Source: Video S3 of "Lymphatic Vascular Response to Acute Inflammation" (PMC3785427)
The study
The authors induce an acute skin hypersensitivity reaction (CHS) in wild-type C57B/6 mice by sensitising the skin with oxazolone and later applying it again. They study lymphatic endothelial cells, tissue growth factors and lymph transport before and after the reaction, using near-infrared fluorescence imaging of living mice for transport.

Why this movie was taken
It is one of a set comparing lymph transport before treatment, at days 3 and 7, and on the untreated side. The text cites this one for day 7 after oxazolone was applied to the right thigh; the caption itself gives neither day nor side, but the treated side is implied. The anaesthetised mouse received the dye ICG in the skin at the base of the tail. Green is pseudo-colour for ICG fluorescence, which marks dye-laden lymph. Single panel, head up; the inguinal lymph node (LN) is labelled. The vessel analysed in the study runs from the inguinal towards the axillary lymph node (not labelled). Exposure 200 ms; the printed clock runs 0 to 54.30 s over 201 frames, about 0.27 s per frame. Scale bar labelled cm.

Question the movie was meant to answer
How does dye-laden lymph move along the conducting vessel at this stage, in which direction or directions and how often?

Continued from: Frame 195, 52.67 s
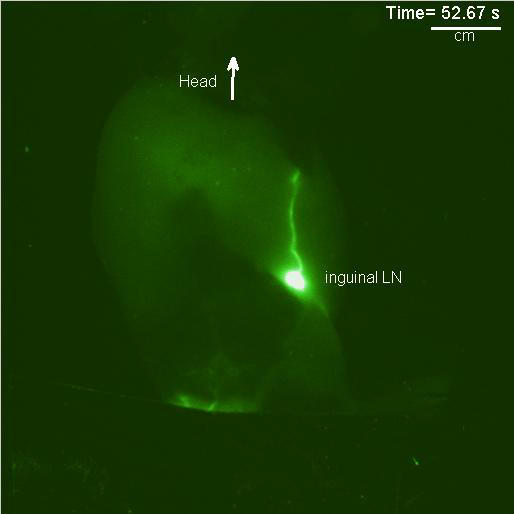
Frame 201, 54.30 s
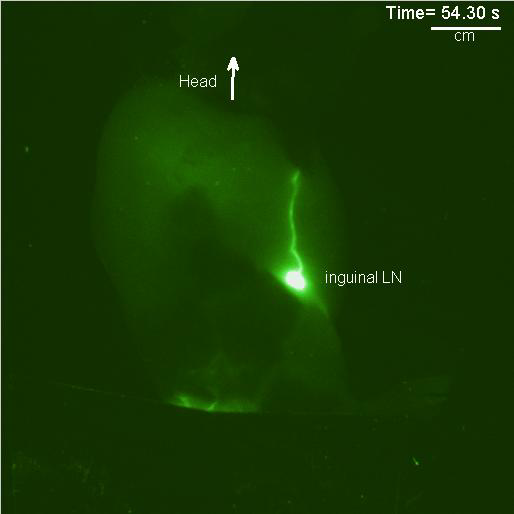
The collector stays relaxed and loading until the recording ends, so the contraction predicted for about 55 s remains untested. Lymph fills it from the node to the forked tip with no beading or travelling front; the stretch just short of the tip is still somewhat thinner than usual, and the tip has begun to fade slightly. The mouse breathes at 52.94 s, again 2.2 s after the last breath, and the column survives once the flank settles by 53.22 s, which again separates breathing from pumping.

Over the whole movie, the mid-vessel contracts six times, about every 9 s. Dye moves headward in every cycle: as clear packets near 1 and 19 s, and otherwise as transfers into the far stretch or tip near 11, 27, 36 and 46 s. The pump is not strictly one-way: a filling front ran toward the node at 7 to 9 s, and the strokes near 11 and 47 s probably pushed some lymph back. The far lymphangion also emptied alone near 16 s and led the contraction near 27 s, so coordination varies. This shows an active pump with imperfect valves and loose coupling; blaming inflammation for that would require matched pre-treatment and untreated-side recordings.

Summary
The inguinal node supplies ICG-laden lymph to a collecting vessel, whose muscle segments (lymphangions) normally push it headward through one-way valves. About 1.4 cm of this collector is visible. Its mid-vessel empties six times, near 1, 11, 18, 28, 36 and 45 s. The strokes at 0.5–2 s and 18–19.7 s send clear packets headward. The one at 10.4–12 s ejects lymph to both sides. Near 27 s the far stretch empties first, mainly into the tip; near 36–37 s emptying sweeps from node side to tip; at 45–48 s the mid-vessel and then the far stretch empty, with the tip gaining and some lymph probably returning. Between 7.2 and 8.8 s a filling front runs toward the node as the far end empties, whereas the refills at 13–15 and 20–22 s run forward from the reserve beyond the bend. The vessel is loaded again at 54.30 s.

Breathing displaces the flank every 2.2 s throughout (25 times, about 27 per minute). Filling often survives these movements and most vessel changes start or continue in still tissue, so muscle is the likelier pump. Wall movement itself is not resolved; contraction is inferred from dye.

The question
Lymph moves in discrete pulses, mostly headward, at about 2–5 mm per second. Beats come every 7–10 s, close to seven per minute; in other work the same flank vessel, surgically exposed in mice, contracted about 6.5 times per minute (PMC4785392). Two strokes give clear packets, and the other four also move dye into the far stretch or tip. Transport is not strictly one-way: the nodeward front at 7–9 s is best explained by backflow, and the strokes near 11 and 47 s probably send some lymph back. How much leaves beyond the tip is unknown, and the saturated node hides gains or losses there. In a companion recording (Video S1, whose caption gives neither day nor side), six successive packets run headward about 7 s apart, more uniformly than here. Effects of inflammation cannot be judged from single recordings without knowing which day and side each shows.

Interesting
The starting point of the contraction changes: mid-vessel near 11 and 45 s, far stretch near 27 s, node side near 36 s. The far lymphangion also empties alone near 16 s. Pacemaker sites may shift along a loosely coupled vessel. In isolated rat collectors, raised outflow pressure favours waves running against flow and raised inflow pressure favours forward waves (PMC12148206), so changing pressures at either end could do this. Confidence is moderate for the varying order, low for the cause. Calcium imaging of lymphatic muscle, with faster recording and controlled pressures, could test it.

The rhythm seems steadier than the output. Pacemaking may persist while stroke strength, filling or valve closure varies; nitric oxide is one candidate cause. Confidence is low to moderate, given six beats. Longer recordings with diameter measurements, with and without inhibition of nitric oxide synthesis, would test this. They could also show whether the interval of about four breaths is more than coincidence, by changing the ventilation rate.

The visible vessel never extends beyond its forked tip, although the tip repeatedly fills and then loses half or more of its dye, as at 41–43.5 s. It may drain into a deeper vessel or branch there, or let lymph slip back. Confidence is high for the endpoint, low for the cause. Tracking dye arrival at the axillary node, then dissecting the tip, would distinguish these.

